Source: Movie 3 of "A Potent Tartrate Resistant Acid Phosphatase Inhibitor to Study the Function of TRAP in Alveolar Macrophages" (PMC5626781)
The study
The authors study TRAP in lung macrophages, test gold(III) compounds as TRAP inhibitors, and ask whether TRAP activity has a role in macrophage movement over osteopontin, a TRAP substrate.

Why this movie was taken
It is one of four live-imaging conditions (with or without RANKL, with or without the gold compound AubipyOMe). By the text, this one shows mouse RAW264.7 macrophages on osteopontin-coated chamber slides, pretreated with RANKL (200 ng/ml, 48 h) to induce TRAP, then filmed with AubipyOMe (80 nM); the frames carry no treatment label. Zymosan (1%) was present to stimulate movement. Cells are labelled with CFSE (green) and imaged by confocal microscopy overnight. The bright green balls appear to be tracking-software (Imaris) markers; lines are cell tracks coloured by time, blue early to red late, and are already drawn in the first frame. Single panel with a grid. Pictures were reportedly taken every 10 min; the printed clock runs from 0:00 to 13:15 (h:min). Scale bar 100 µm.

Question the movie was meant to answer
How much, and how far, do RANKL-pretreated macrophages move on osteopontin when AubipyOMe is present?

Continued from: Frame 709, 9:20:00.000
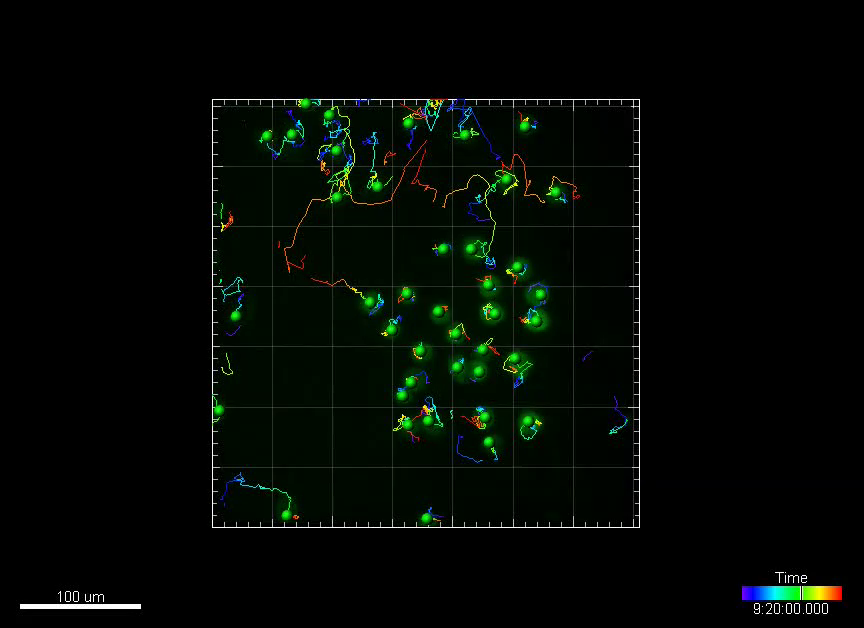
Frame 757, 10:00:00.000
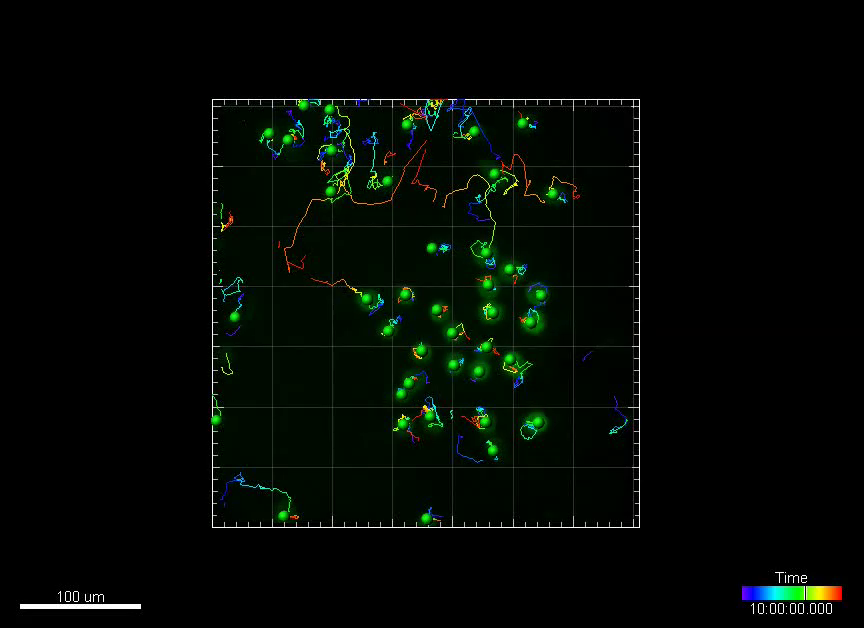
Neighbouring macrophages above the central group crawl apart while most of the group stays anchored. Their centres go from about 23 to 45 µm apart, as one gains roughly 10 µm away from the group's midline and the other about 12 µm the opposite way, mainly after 9:30. Repulsion after their edges touched could explain this, but contact is not resolved, and independent fronts would do the same.

Other movers keep their own timing. A cell at the lower right makes much of its 9 µm move by 9:25, while one below the upper border makes most of its 10 µm move after 9:50. Most central cells shift under 5 µm, and the lower-left cell pauses, so AubipyOMe still leaves motility episodic rather than blocked.

One cell of the separating pair loses its marker at 9:50 and regains it by 10:00. A cell below the upper group goes unmarked around 9:40, then reappears about 12 µm away. Both returns favour detection gaps over detachment.

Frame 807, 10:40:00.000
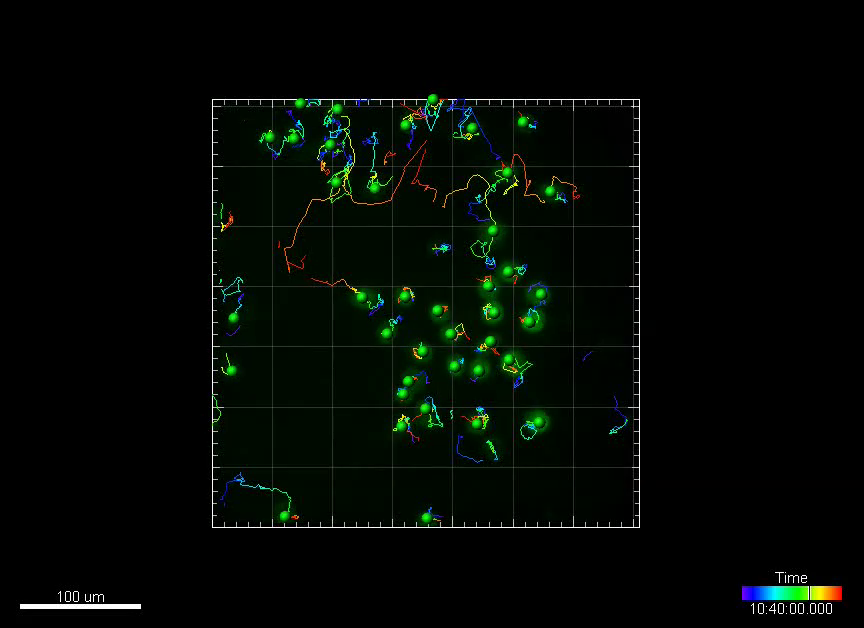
The macrophage that moved away from its neighbour above the central group now keeps running, showing sustained polarity while most cells stay anchored. It crawls about 19 µm toward the upper group, at a fairly steady 0.5 µm/min by the clock. Because this run continues well clear of the former neighbour, contact repulsion is not needed to maintain it. A stable actin-rich front matched by rear release is likelier, and AubipyOMe evidently still allows this in some cells.

Others move in bursts: one cell in the upper group covers most of its 12 µm between 10:10 and 10:25, and a newly marked cell at the left edge makes most of its 12 µm shift after 10:15. Most central cells move under 5 µm.

The former neighbour's marker comes and goes, favouring failed detection over detachment. The marker below the central group disappears after 10:35. A dimmer CFSE halo lingers at its last position at 10:40, so loss of detection came before any departure; whether the cell is rounding up, leaving focus or staying put is open.

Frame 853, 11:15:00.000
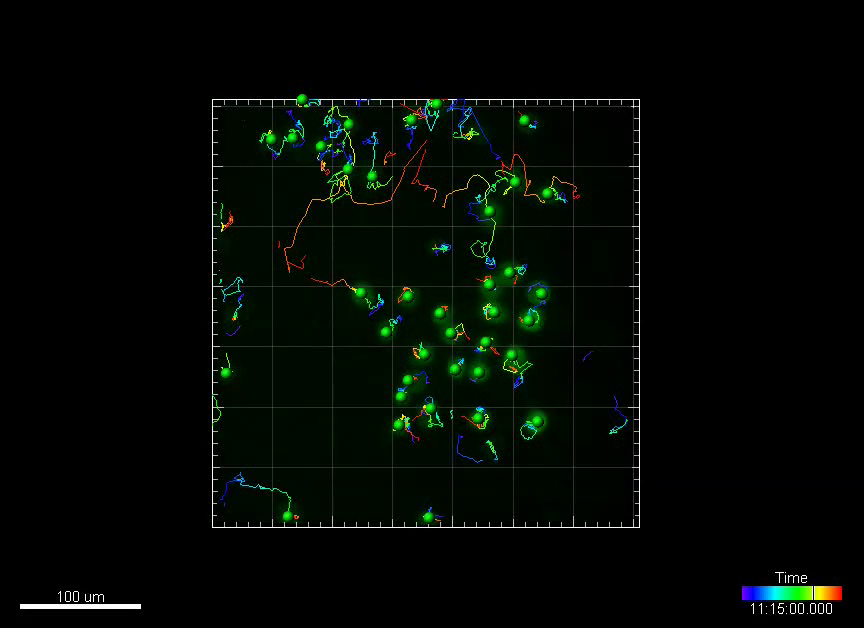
The macrophage running from the central group toward the upper cells keeps its polarity for another 35 minutes. It adds about 16 µm, for roughly 35 µm over 75 minutes, while most central cells shift 5 µm or less. It slows between about 10:50 and 11:00, then picks up and bends sideways, so its front is probably re-aimed while rear release continues, without a full stop. Persistence of this length shows that AubipyOMe does not prevent a stable front in every cell.

Other cells move too. One high in the upper group matches the runner, crawling about 16 µm in steady steps. Another there holds still until about 11:00, then covers some 7 µm in 10 minutes, fitting sudden rear release. A cell to the runner's upper right advances about 10 µm, mostly after 11:00. The gap between it and the runner narrows to about 33 µm, but nothing shows mutual attraction. The lower-left cell stays paused.

A left-edge marker and one at the upper edge disappear; lost detection is possible, so neither establishes detachment.

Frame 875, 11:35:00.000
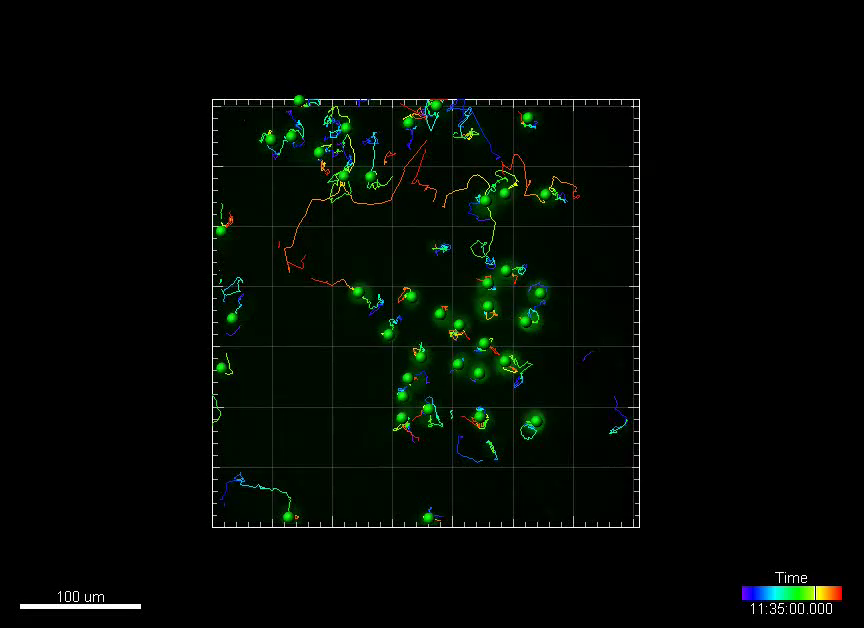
Two macrophages above the central group now converge and then nearly stop. The long-distance runner gains about 9 µm and the cell to its upper right about 12 µm, mostly by 11:25, so their spacing falls from about 32 to 18 µm while both markers persist. Their CFSE haloes come close, and contact between spread edges could locally suppress protrusion and end both runs. Two independent pauses remain possible, and contact is not resolved. The mutual approach makes attraction more plausible than it looked last time, but a chance crossing would look the same, and nothing shows fusion.

Elsewhere, movement starts as this pair slows: one mid-group cell makes most of its 10 µm move after 11:25, and an upper-group cell shifts about 7 µm, mainly at the end. Most central cells still move under 5 µm, keeping motility episodic under AubipyOMe.

Two left-edge markers reappear by 11:25 and 11:30, favouring interrupted tracking or border crossing over detachment.

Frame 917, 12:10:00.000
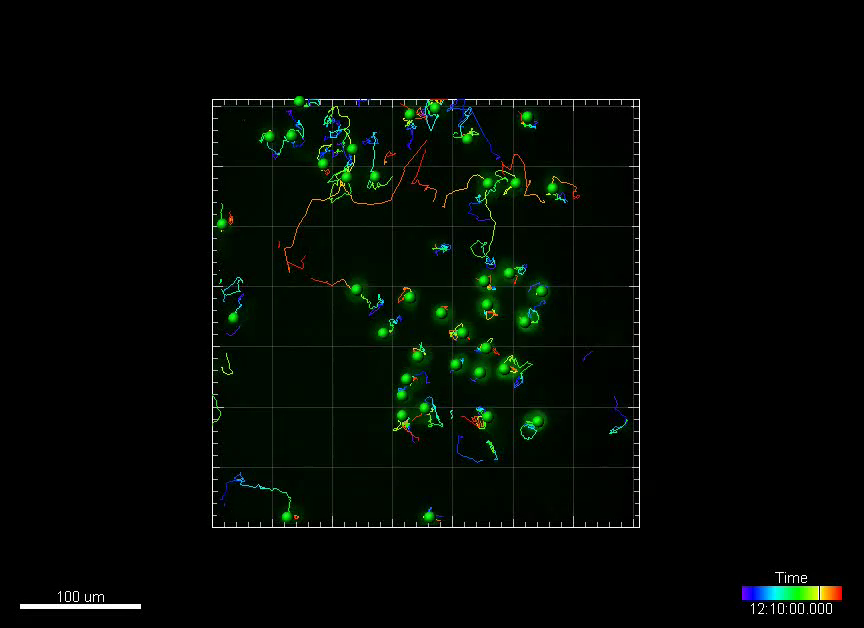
The two macrophages that converged above the central group start crawling again, so last interval's near-stop was a pause and not the end of their runs. The runner restarts first, around 11:45, and gains about 14 µm. Its neighbour holds until about 11:50, then covers about 12 µm. They first move the same way at about 16 to 17 µm spacing, then draw apart to about 23 µm after 12:00 as the neighbour veers off. Contact may have briefly suppressed protrusion before new fronts formed on their free sides, but contact is still unresolved. Separation argues against fusion and lasting attraction.

In the upper group, one cell waits until about 11:50, then sets off away from the border, covering about 17 µm in 20 minutes through several consecutive steps. Its CFSE moves with it, so a newly stabilised front is likelier than a swapped identity or one rear snap. Its neighbour gains about 10 µm more gradually. Most central cells move under 5 µm, and the lower-left cell stays paused, so motility under AubipyOMe remains confined to a minority.

A left-edge marker disappears, leaving that cell's fate open.

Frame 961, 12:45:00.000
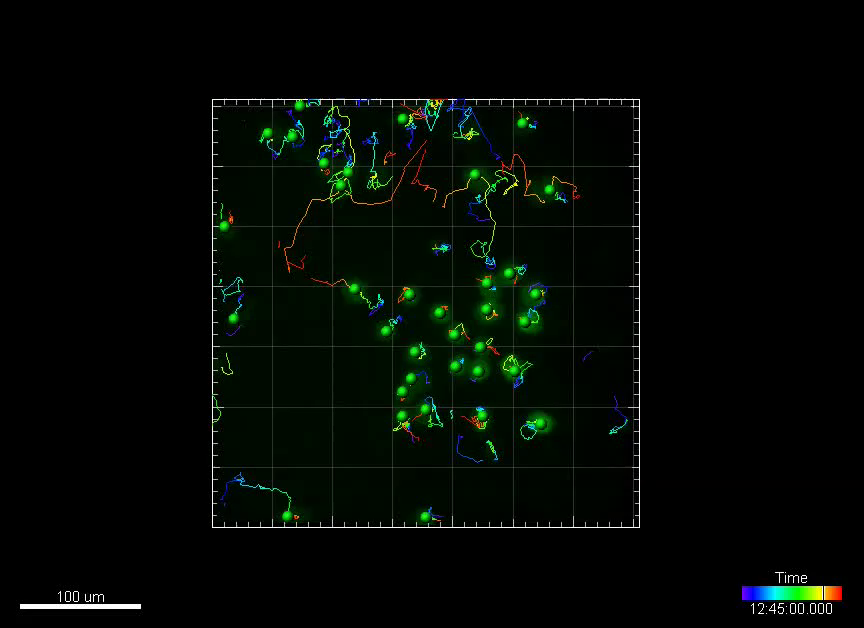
The runner above the central group pauses again, then resumes with a turned front, while the cell it had met holds almost still at first. After about 12:20 the runner gains roughly 14 µm steadily, opening their spacing to about 33 µm by 12:35. Because this cell kept moving long after the near-encounter, an internally maintained front is now likelier than contact repulsion.

The former partner loses its marker after 12:35, but its cell probably starts to crawl: CFSE fades where it sat and brightens between that spot and the isolated neighbour on its far side, until their haloes merge by 12:45.

In the upper group, the macrophage that set off last interval keeps straight on, adding about 20 µm at a steady 0.6 µm/min. It comes within about 12 µm of a slower neighbour, from about 24. Nothing resolves contact or fusion. Its unbroken course fits a stable front with matched rear release better than a single rear snap.

Most central cells shift under 6 µm, and the lower-left cell remains anchored, so AubipyOMe still leaves long travel to a minority. Three other markers among the upper cells are lost by 12:45; their fates are open, and displacement there may be undercounted.

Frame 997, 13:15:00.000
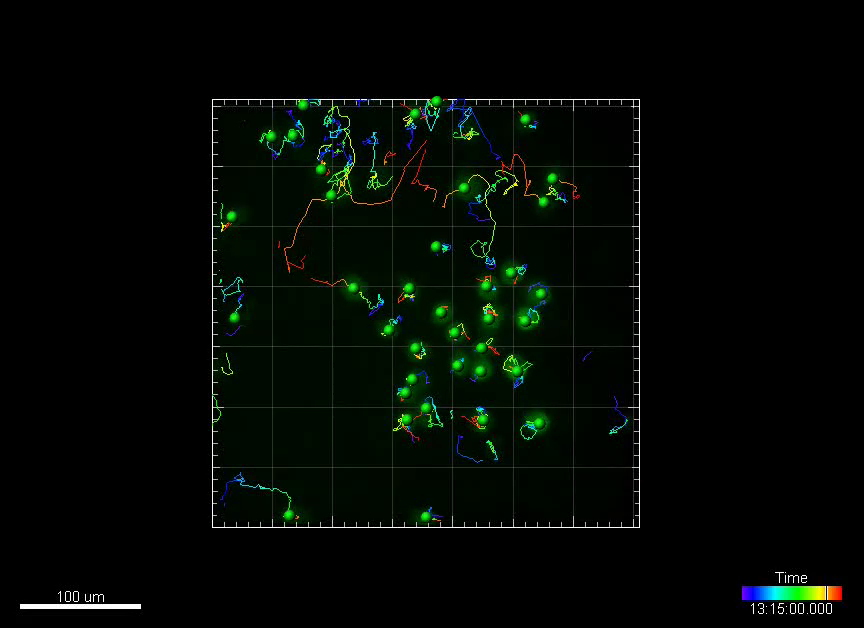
Two macrophages at the right, whose haloes had merged, now part again, and other cells outside the central group restart while most inside it keep their grip and shift under 5 µm. A broad CFSE patch with a lobe on one side resolves into two: a second marker appears by 13:05, and the two are about 21 µm apart by 13:15. The second cell is most likely the runner's former partner, whose CFSE had shifted toward this neighbour after its marker was lost about 25 µm away. Touching or overlapping cells that separate argue against fusion, and no division is resolved.

The runner stays still until about 12:55, then turns back from the upper edge and gains about 14 µm. One of the upper-left pair moves about 11 µm on nearly the same schedule, while a left-edge cell heads the opposite way for about 10 µm. The opposed directions rule against stage drift and favour separately formed fronts, though their common onset leaves a shared trigger possible. The lower-left cell remains anchored.

The upper-left cell's close neighbour loses its marker, then reappears about 9 µm from where it was lost at 13:05 before vanishing again, favouring failed detection over fusion. Above the central group, a marker returns beside an early track, so that cell probably stayed attached while undetected.

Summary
RAW264.7 macrophages crawl on osteopontin by extending actin-rich fronts, gripping the coating and releasing their rears. RANKL was used to raise TRAP, which in osteoclasts removes phosphates from osteopontin and promotes detachment and migration (PMC5602878); AubipyOMe should oppose that. From 0:00 to 13:15 most central cells stayed anchored, often shifting under 5 µm per interval, while a minority alternated pauses with runs, probably as fronts formed and collapsed and rears held or yielded. Some runs were long and straight: one upper cell covered about 28 µm between 2:15 and 2:45, and another about 37 µm between 11:50 and 12:45. The lower-left cell advanced repeatedly until about 10:00 and ended some 55 µm from its start, then stayed nearly still. A cell above the central group did the reverse: it barely moved through 3:05, then crawled about 85 µm along its path from 10:00 to 13:15, pausing and turning. Starts sometimes coincided, but mixed directions and stationary neighbours exclude stage drift as the cause. Marked cells fell from about 46 to 37, largely through lost detection and probable border crossing; no death, division or fusion was resolved.

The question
Partly answered. With AubipyOMe, movement persisted but was unequal. About half of the central cells finished within 10 µm of where they started, while the most mobile ended roughly 55 to 67 µm away. Sustained runs reached about 0.5–0.9 µm/min and brief bursts about 1.2 µm/min by the clock, or half that if frames were truly 10 min apart. The median one-hour displacement was about 3.3 µm, against about 3.0, 4.6 and 2.2 µm in the paper's three companion movies followed the same way. So motility here sits within their range, but each is a single field, tracks break often, and no frame carries a treatment label. Identity swaps and lost markers limit population averages. The drawn tracks also appear to continue about two hours past 13:15, including some long late runs not shown here. This movie cannot show whether AubipyOMe slowed the cells or whether TRAP was involved.

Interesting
First, macrophages switch between anchored and running states in both directions, as the lower-left cell and late runner show. This suggests reversible polarity or adhesion rather than fixed cell types. Confidence is fairly high for the switching and low for its cause; imaging F-actin and paxillin while manipulating ROCK or integrins would test it.

Second, central cells are more confined than upper and edge cells, with median hourly displacements of about 3.1 and 4.7 µm. Uneven osteopontin, local zymosan or cell-derived signals could explain this. Confidence is moderate, because tracking errors are worst in the crowded upper group. Labelled osteopontin and zymosan, with randomised cell density, would separate these causes.

Third, close neighbours did not evidently fuse, despite RANKL. Two left-central cells were about 12 µm apart at both 3:05 and 13:15, and two cells at the right merged their CFSE haloes around 12:45, then parted to about 21 µm. They may adhere yet lack fusion competence, or simply share a firmly adhesive patch. Confidence is moderate for the pairing and low for contact. Membrane and nuclear labels, DC-STAMP staining and longer RANKL exposure with and without AubipyOMe would test this.

